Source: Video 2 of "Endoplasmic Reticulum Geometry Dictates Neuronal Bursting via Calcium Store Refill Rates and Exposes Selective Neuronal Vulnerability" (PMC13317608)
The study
The authors use human cortical neurons made from induced pluripotent stem cells by NGN2 expression (iNeurons), grown as connected networks, and test how the endoplasmic reticulum (ER) and its calcium store relate to neuronal calcium activity.

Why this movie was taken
It tests a drug acting on the ER store. CPA (cyclopiazonic acid, 25 µM) reversibly inhibits SERCA, the pump that moves calcium from the cytosol into the ER. Cultures about 28 days into differentiation express Neuroburst, a genetically encoded cytosolic calcium indicator under a synapsin promoter (shown yellow, brighter when cytosolic calcium rises). Three panels play side by side: before CPA (left), with CPA (middle), after washout (right). The related figure gives 1 min after CPA and 5 min after washout; whether these times apply exactly to the movie is not stated. Whole-network imaging used a 4× objective at 3.33 Hz for 1 min; the printed clock runs from 0.00 to 59.07 s. Scale bar 200 µm.

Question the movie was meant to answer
How does cytosolic calcium activity across the culture compare before CPA, during CPA and after washout?

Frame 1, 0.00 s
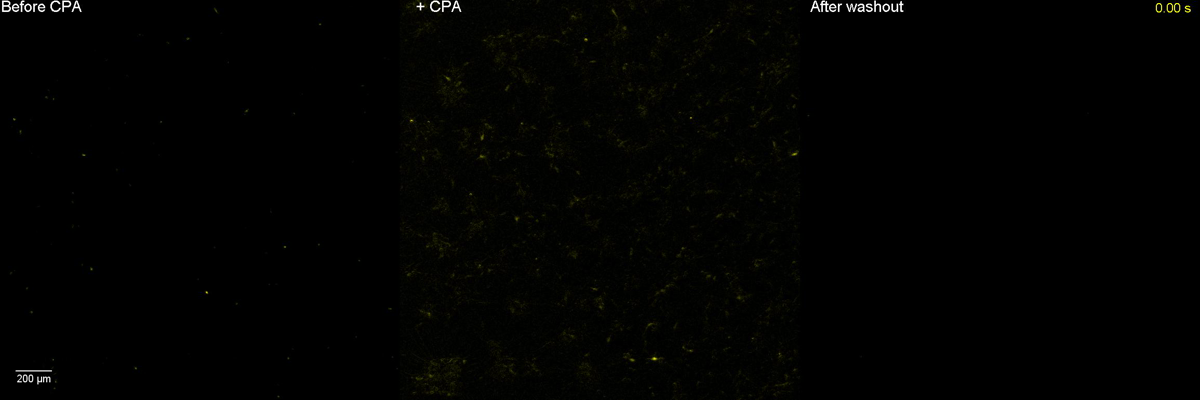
These human cortical iNeurons form a connected excitatory network in which calcium reaches the cytosol from two sources. Action potentials and synaptic input open calcium channels in the plasma membrane, and the ER can add calcium through IP3 and ryanodine receptors. SERCA pumps calcium back into the ER, while plasma membrane pumps and exchangers expel the rest. NGN2 neurons are mostly glutamatergic and, in other cultures, fire synchronously through AMPA receptors (PMC11198861), which Neuroburst would report as a shared rise. CPA stops ER refilling, so leak should drain the store and raise cytosolic calcium, and store-operated entry may follow; washout tests whether this reverses.

At this instant the untreated network is mostly quiet, with calcium raised in only scattered, separate cell bodies. Under CPA, many more neurons across the culture show moderate signal, some of it in elongated shapes that are probably processes, and a few cells are much brighter; a faint even glow also covers cell-free ground there, so not all of this signal is neuronal calcium. After washout almost no cell is above the dark level. The three panels are separate recordings on one clock, so one frame cannot tell whether CPA has lifted resting calcium or a network burst happens to be under way, nor whether the washed network is silent or between bursts.

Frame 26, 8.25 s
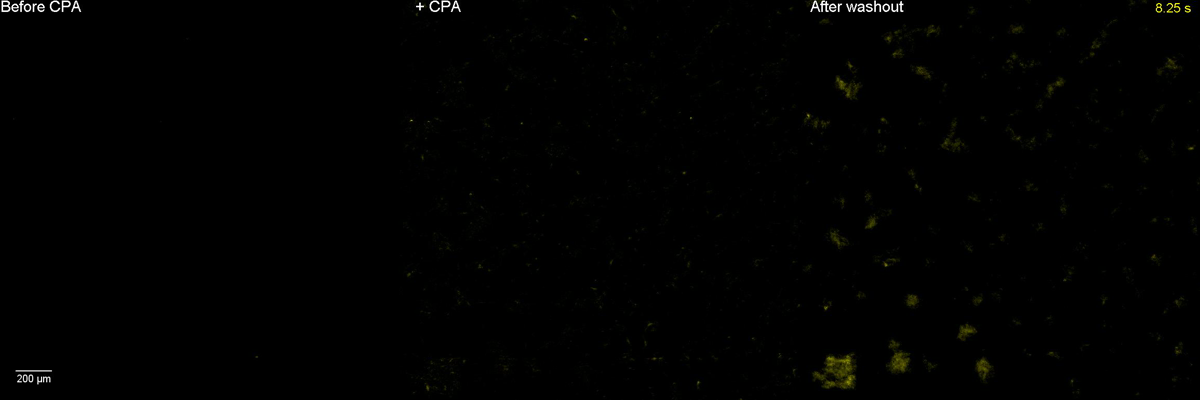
The washed network has fired a synchronous burst, so its earlier darkness was a pause between events rather than lost excitability. Neuroburst stays dark until about 7.6 s, shows traces in a few cells and clumps at 7.92 s, and by 8.25 s rises in patches across the whole culture. Spread this wide within about 0.3–0.6 s fits recurrent synaptic excitation driving action potentials and voltage-gated calcium entry; a slow calcium wave passing from cell to cell is unlikely. The patches probably mark clumps of somata and neurites loading calcium together. SERCA may be working again, but one burst does not show that the ER has refilled.

Under CPA, much of the widespread signal fades within the first 1–3 s. Part of that loss is a field-wide glow that also leaves cell-free ground, probably from the start of illumination; the rest could be the tail of an event or early bleaching. Many neurons remain dimly visible, and individual cells brighten for a few seconds at different times, which is uncoordinated activity that slowed clearance may prolong. The untreated network's few active cells also fade, without a burst so far.

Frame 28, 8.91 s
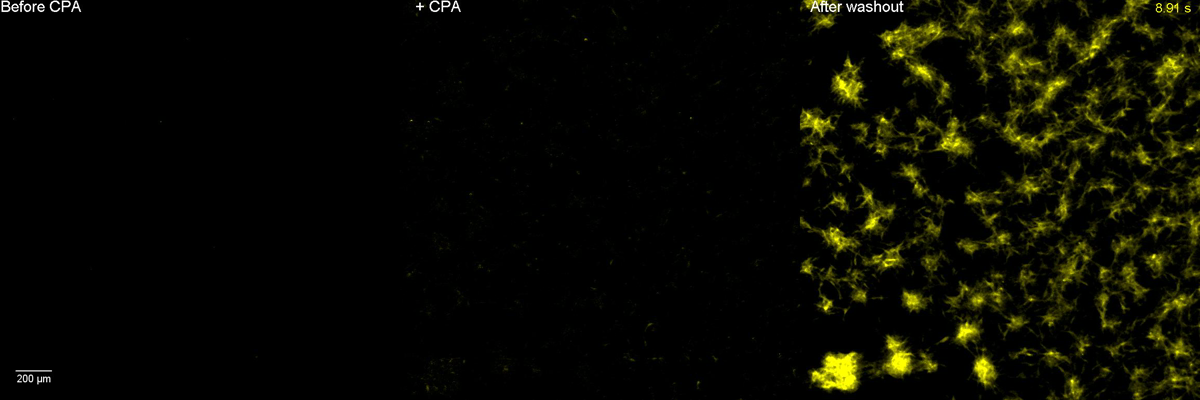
The washed network is now in the steep phase of its burst. Neurons across about 2 mm of culture load calcium together within 0.66 s, with no front crossing the field. Recurrent excitation probably keeps them firing, and each spike adds entry through voltage-gated channels faster than pumps and exchangers can clear it. Calcium-induced release from the ER may add to this, but Neuroburst reports only the cytosolic total.

Clumps that were faint at 8.25 s brighten first, then branching processes appear around and between them, supporting the earlier reading of clumped somata and neurites. Calcium need not be spreading outward: thin processes hold less indicator and would become visible later even if they rose at the same time. The densest clumps are near the display limit, so their peaks may be understated.

The CPA-treated network keeps only dim, scattered active cells, and the untreated one stays almost silent, so neither yet offers a burst for comparison.

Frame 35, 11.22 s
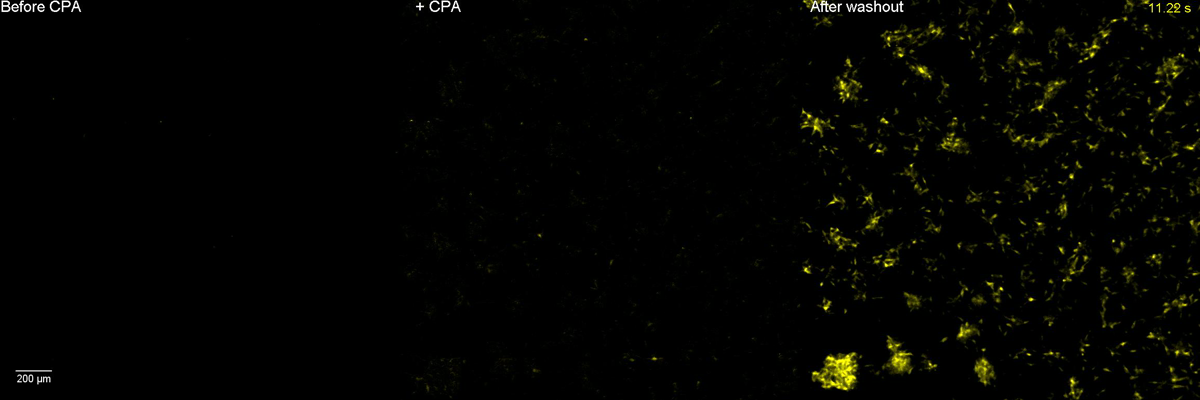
The washed network has passed the peak of its burst and is clearing calcium everywhere at once. Neuroburst is still about a fifth short of its maximum at 8.91 s; it gains more slowly to a peak at about 9.6 s, then falls, fastest between about 10.2 and 11.2 s. Calcium entry therefore outpaced clearance for about 1.3 s after the patches appeared. Firing has probably collapsed through synaptic depression and calcium-activated potassium currents, which lets pumps and exchangers overtake entry; in a model of human iPSC-derived networks a slow afterhyperpolarising current ends each burst, while depression lowers firing within it (PMC11589196).

The branching processes disappear first, leaving compact spots that are probably individual somata, so the clumps do contain many cell bodies. Neurites have more membrane per volume and should extrude calcium faster, but their weaker signal would also drop below the display threshold sooner. SERCA uptake may contribute to this recovery, though the decay alone cannot separate it from export across the plasma membrane.

Under CPA, single neurons still brighten separately against a dim background, and the untreated network shows only a few faint cells. Neither joins in a burst, so their clearance cannot yet be compared.

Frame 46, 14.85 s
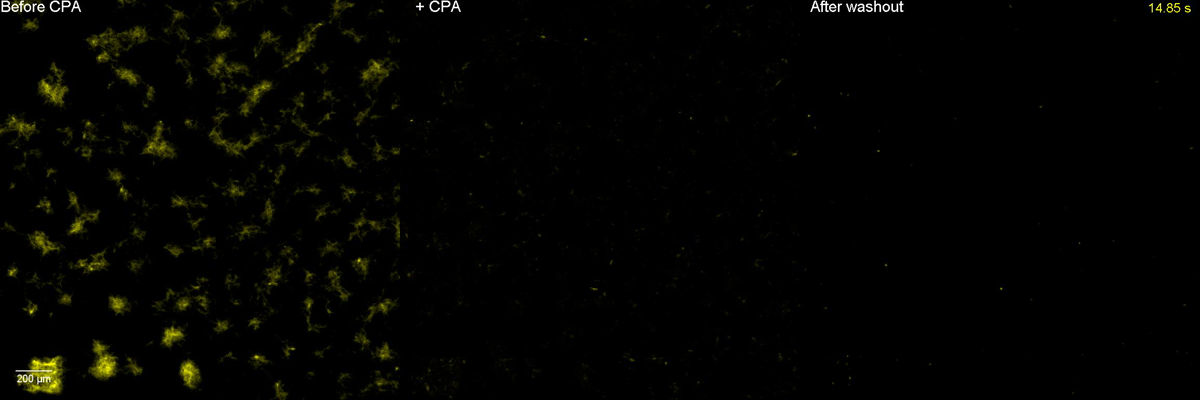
The untreated network now fires its first burst, so its silence was also a pause between events. Only a few cells are above the dark level at 14.19 s, yet by 14.85 s calcium has risen in patches across the whole culture, again too fast and too widespread for a slow intercellular wave. The patches match those of the washed burst, so this is probably the same field, and the same neurons were recruited before CPA and after washout. That supports recovery of synchronous firing.

The washed network has almost finished clearing. Most neurites and clumps fade by about 12.5 s, but a few somata stay bright for another second or two. Those cells probably took in more calcium, clear it more slowly or keep firing.

Under CPA, cells remain dimly and separately active with no shared rise. Because the untreated network itself waited over 14 s, this absence does not yet prove that CPA blocks bursting.

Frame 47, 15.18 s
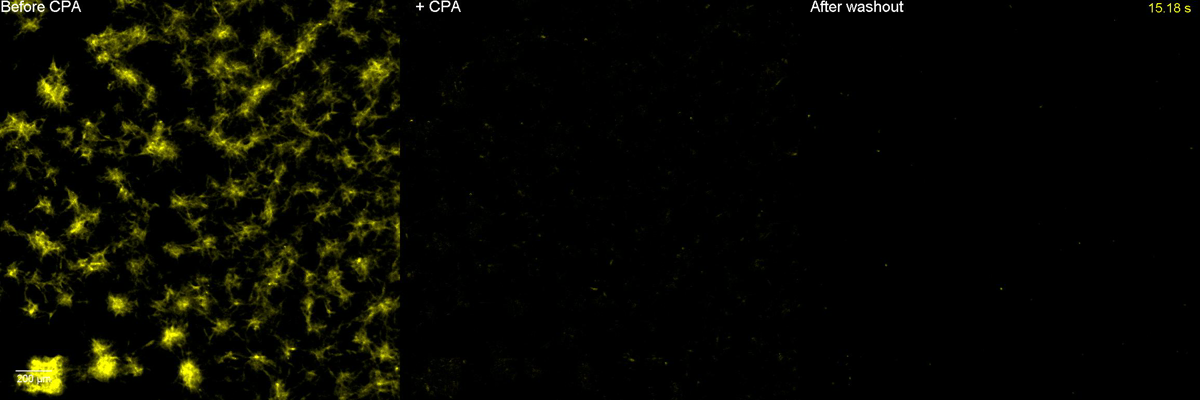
The untreated network is in the steep phase of its burst, with calcium entry outpacing clearance even though SERCA is uninhibited here. In one 0.33 s frame, the clumps already active at 14.85 s brighten in place, and fine neurites appear around and between them, many bridging neighbouring clumps. No front crosses the culture, although spikes and synapses could recruit 2 mm of network faster than this frame rate resolves. The continued rise probably reflects repeated firing through voltage-gated channels, plus the indicator's own lag; ER release could add to it but is not separable here.

The sequence repeats that of the washed burst, clumps first and then processes, which supports similar recruitment before CPA and after washout. The bridging neurites could carry the connections that synchronise the clumps, though the signal does not show synapses. The densest clumps approach the display limit.

The CPA-treated network stays dim and uncoordinated, and the washed one remains at rest with a few bright somata.

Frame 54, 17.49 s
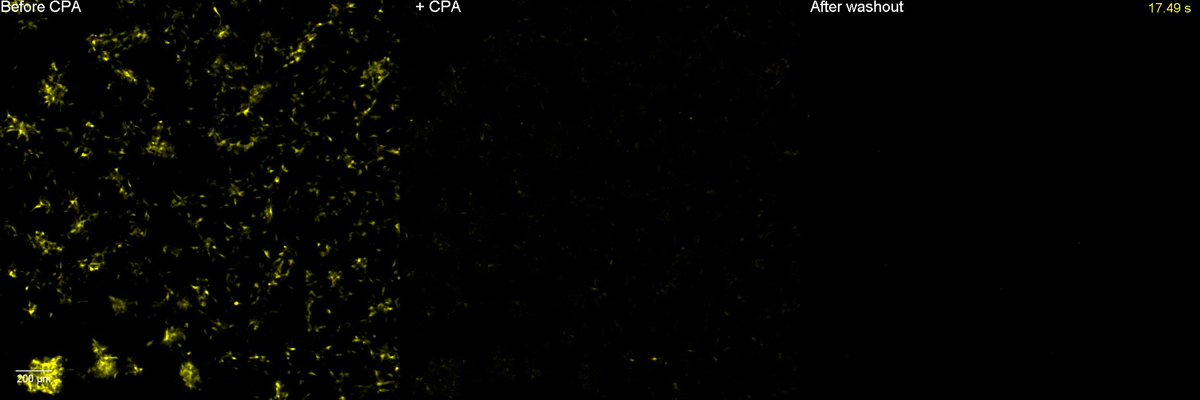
The untreated network peaks and ends its burst, with calcium clearance overtaking entry across the culture. Neuroburst climbs to a maximum at about 15.8–16.2 s, then falls, and by 17.49 s the neurite mesh has mostly vanished, leaving compact, often spindle-shaped somata. Firing has probably stopped, so pumps and exchangers, here including SERCA, lower calcium unopposed.

The somata become distinct as the mesh fades, and they peak about 0.3 s after the neurites, some still brightening while the mesh is already dimming. A soma has less membrane per volume, so it should load and empty more slowly than a thin process. The early clumps look fibrous, so much of their first signal probably comes from dense neurites. The largest clumps stay bright longest, perhaps because many cells overlap there.

From patches to isolated somata takes roughly 2.6–3 s both here and after washout, which supports recovered burst dynamics without proving ER refilling. The washed network's last bright somata fade, while CPA-treated cells remain dim, with no burst.

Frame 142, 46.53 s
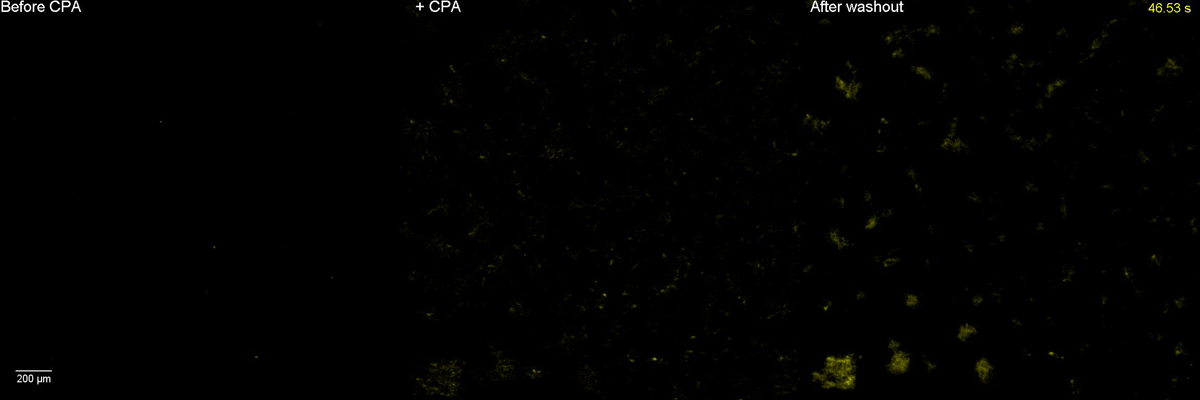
Both drug-free networks have kept bursting, and the washed one now starts its third synchronous burst. Its second began at about 28.1 s, peaked near 29.4 s and cleared by about 32 s; the untreated network fired its own second burst from about 34.0 s, peaking near 35.3 s and clearing by about 38 s. Intervals between onsets are similar, 19.8 then 18.4 s after washout and 19.4 s before CPA, so each network recovers excitability on a similar schedule. Such pauses probably reflect recovery from synaptic depression and calcium-activated potassium currents. At 46.53 s calcium again rises in the fibrous clumps that led the burst at 8.25 s, without a front; dense local wiring could make them reliable early participants, though overlapping neurites also make them easier to detect.

Under CPA no burst occurs while the other two networks fire three between them. Instead, many clumps and cells brighten weakly together between about 20.5 and 22.8 s, then fade over about 3 s, reaching only about one thirtieth of the untreated burst's field-wide signal. Smaller, less shared rises follow at about 36, 43 and 46.5 s over a slowly rising background. Weak, poorly synchronised firing or a shift in resting calcium from store leak and entry could explain them. Between bursts, the untreated network keeps only a few separately active somata.

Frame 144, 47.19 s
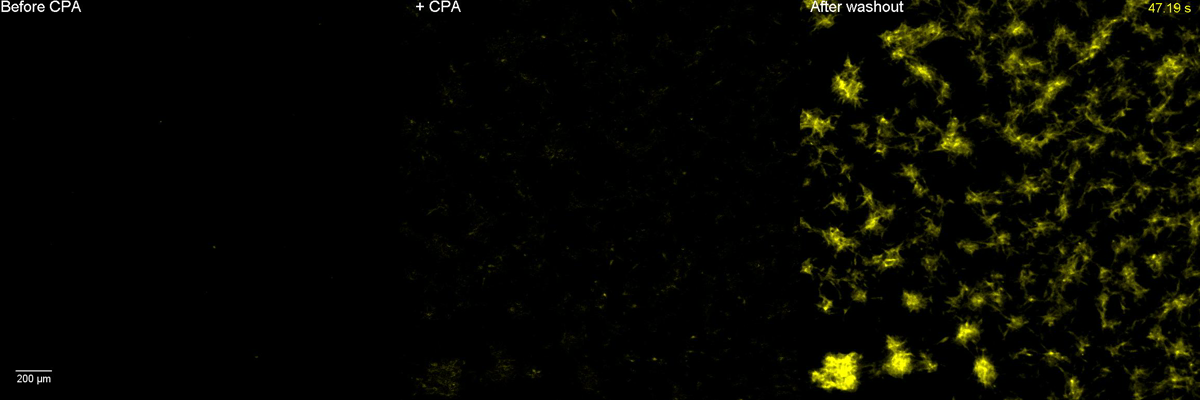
The washed network turns its synchronous onset into a full burst within 0.66 s, so whatever limits firing between bursts has again recovered enough for recruitment across the whole culture. Neuroburst gains about equally in both 0.33 s steps: first the faint fibrous clumps brighten in place and many new ones appear between them, then fine, branching neurites that bridge clumps fill in. Calcium entry therefore still clearly exceeds clearance at 47.19 s, with no sign yet of a balance; saturation in the largest clumps hides part of their rise.

This third burst repeats the two earlier washed bursts in its pattern, again without a resolved front, which suggests stable wiring and recovered synaptic drive. It rises less far at the same stage, which bleaching or smaller calcium loads could explain. It does not measure how full the ER is.

The untreated network stays between bursts. Under CPA, the dim clumps do not join in a burst, and their signal hardly changes.

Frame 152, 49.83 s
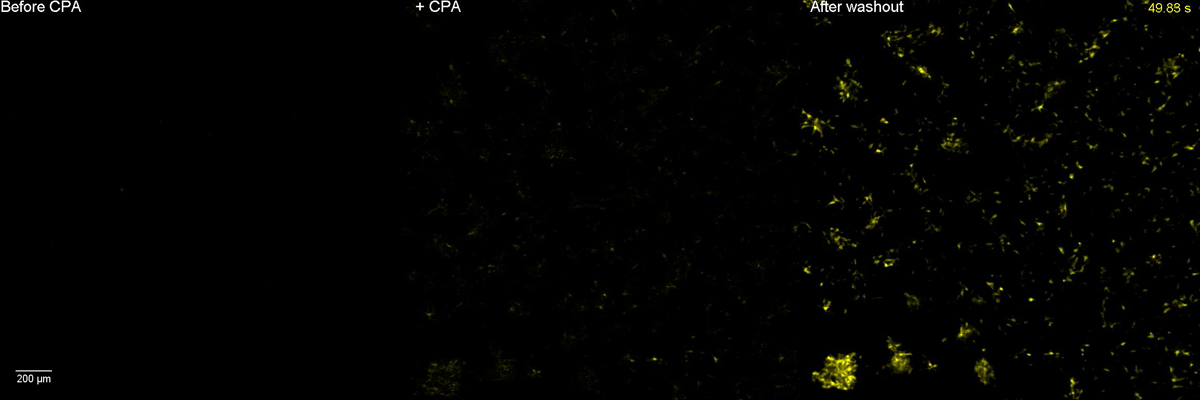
The washed network peaks and ends its third burst, and calcium clearance overtakes entry across the whole culture at once. Neuroburst keeps rising after 47.19 s to a maximum at about 47.5–47.9 s, then the neurite mesh dims, falling fastest between about 48.8 and 49.8 s and leaving mostly compact somata by 49.83 s. Firing has probably stopped, so pumps and exchangers work with little new entry.

Small spindle-shaped somata appear in the dark gaps between clumps at about 48.2 s, while neurites are already fading. They were not hidden beneath mesh, so a later somatic rise, about 0.4 s after the neurites, supports slower loading of cell bodies. The clumps resolve into groups of somata. The high phase lasts longer than in earlier bursts (half-width about 2.3 s, against 1.6–2.1 s), but the final fall is as steep as before, so prolonged firing explains the length better than slower clearance. SERCA's share remains unknown.

In the untreated network, single somata fade and another appears without recruiting neighbours. CPA-treated clumps stay dim and nearly steady, with no burst.

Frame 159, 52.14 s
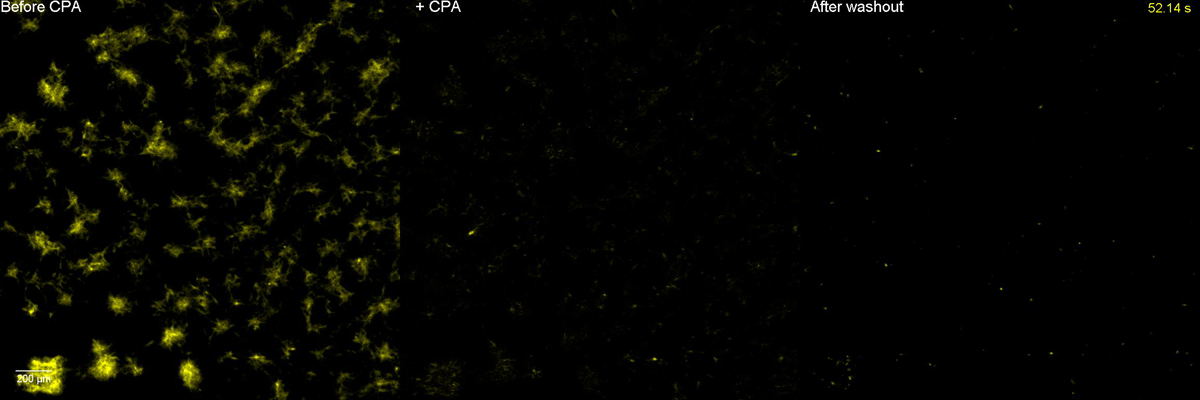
The untreated network fires its third burst, so its quiet is again a pause during which excitability recovers. Neuroburst is faint in a few separate cells and clumps at 51.48 s, rises in fibrous clumps across the culture by 51.81 s, and strengthens in them by 52.14 s, when the first processes show but many gaps between clumps are still dark. Clumps on one side look brighter at first, as in the earlier bursts, perhaps from a head start of about 0.1 s or denser neurites. This onset comes about 17.7 s after the previous one, close to the 18–20 s between bursts after washout, which supports recovered burst timing.

Under CPA, one elongated cell brightens strongly by 51.48 s and stays bright, but recruits no neighbours, so single cells can still load calcium without network recruitment. Each drug-free recording now holds three bursts in a minute, while the CPA recording has none after its first seconds, which makes burst suppression by CPA convincing for this culture. The cause could be altered excitability or transmitter release, neither measured here.

The washed network has cleared to scattered somata.

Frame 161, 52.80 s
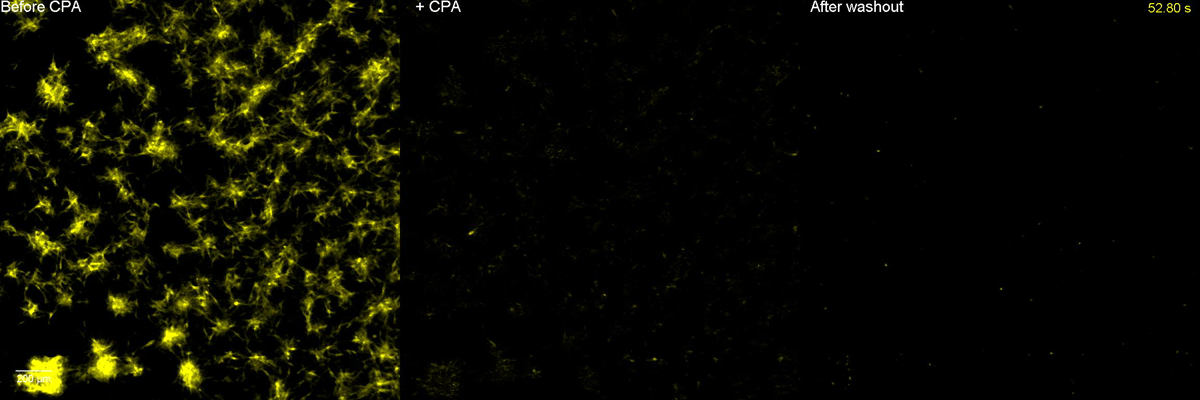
The untreated network carries its third burst to its peak, with calcium entry still outpacing clearance until about 1 s after onset, much as in its earlier bursts. Most of the fine bridging mesh appears by 52.47 s and thickens by 52.80 s. Neuroburst gains more in the first 0.33 s than in the second, so firing is probably waning or clearance catching up, although indicator lag and saturation in the largest clumps could also slow the apparent rise. The same clumps brighten in place, which again suggests stable wiring. The three untreated peaks become progressively lower, as do those after washout; bleaching probably explains much of this, though a smaller calcium load cannot be excluded.

Under CPA, faint clumps match the positions of the largest untreated ones, so these neurons are still present and detectable but do not join a burst. The bright elongated cell begins to dim, so even with SERCA inhibited it can lower its calcium, probably by export across the plasma membrane. The washed network's remaining somata keep fading.

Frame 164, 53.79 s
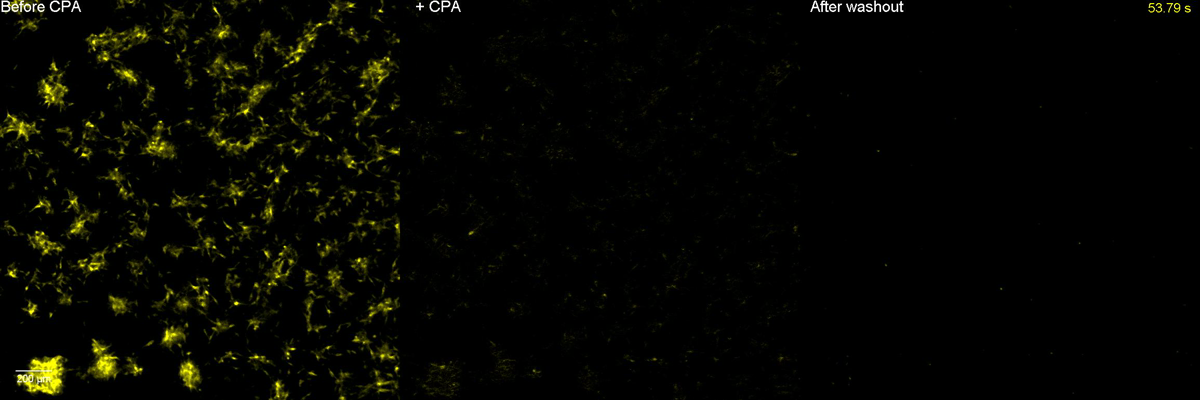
The untreated network has passed the peak of its third burst, and calcium clearance now outpaces entry across the culture. Neuroburst was at its maximum at 52.80 s, about 1 s after onset. It is already slightly lower by 53.13 s and falls steeply through 53.79 s, so the slowing rise did precede the turnover. Firing has probably waned through synaptic depression and calcium-activated potassium currents, leaving SERCA and plasma membrane export to lower calcium together.

The fine bridging neurites dim first, while spindle-shaped bodies, probably somata, hold their signal and stand out in the gaps; the large clumps are still fibrous. This repeats the order of the earlier bursts and fits slower unloading of cell bodies, although faint neurites also reach the display threshold sooner.

CPA-treated neurons remain dim, and the elongated cell dims steadily, so it still clears calcium with SERCA inhibited, over seconds. With no burst there, the effect of SERCA inhibition on burst clearance cannot be measured. More of the washed network's last somata fade.

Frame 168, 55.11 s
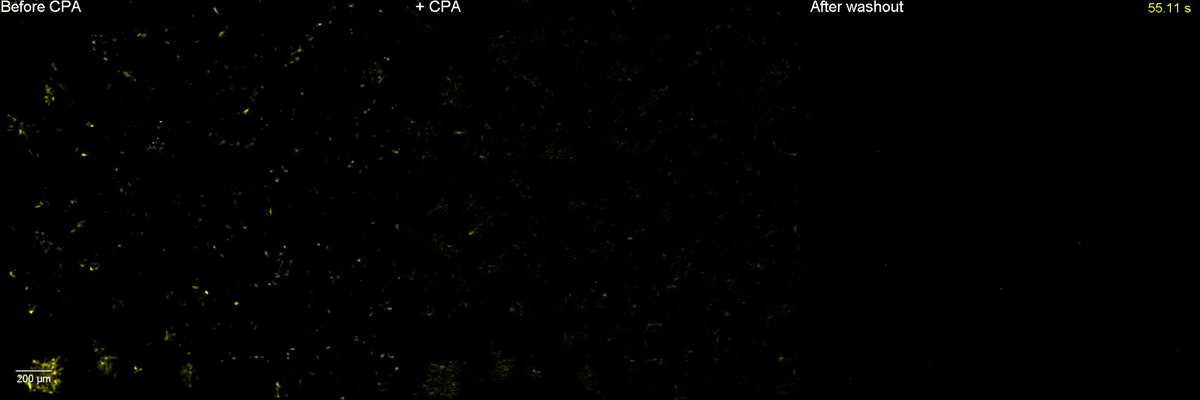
The untreated network completes its third burst, and SERCA and plasma membrane export probably clear calcium with little new entry. Neuroburst falls steeply until about 54.45 s, then more slowly, as expected when clearance slows as calcium nears rest. Fibrous clumps lose their neurites and break into separate somata by 55.11 s, about 3.3 s after onset. This matches the third washed burst, and the last part of the fall is equally steep in both, so recovered clearance is better supported, though not ER refilling.

Clearance differs between cells: a few compact somata dim little while their neighbours vanish. They may load more calcium, export it more slowly or keep firing, although display saturation could hide part of their decline. The largest clump also lingers, probably because many cells overlap.

Under CPA, the overall signal stays level, with some cells rising while others fall, so no shared event accompanies the untreated burst. The washed network is almost dark, between bursts.

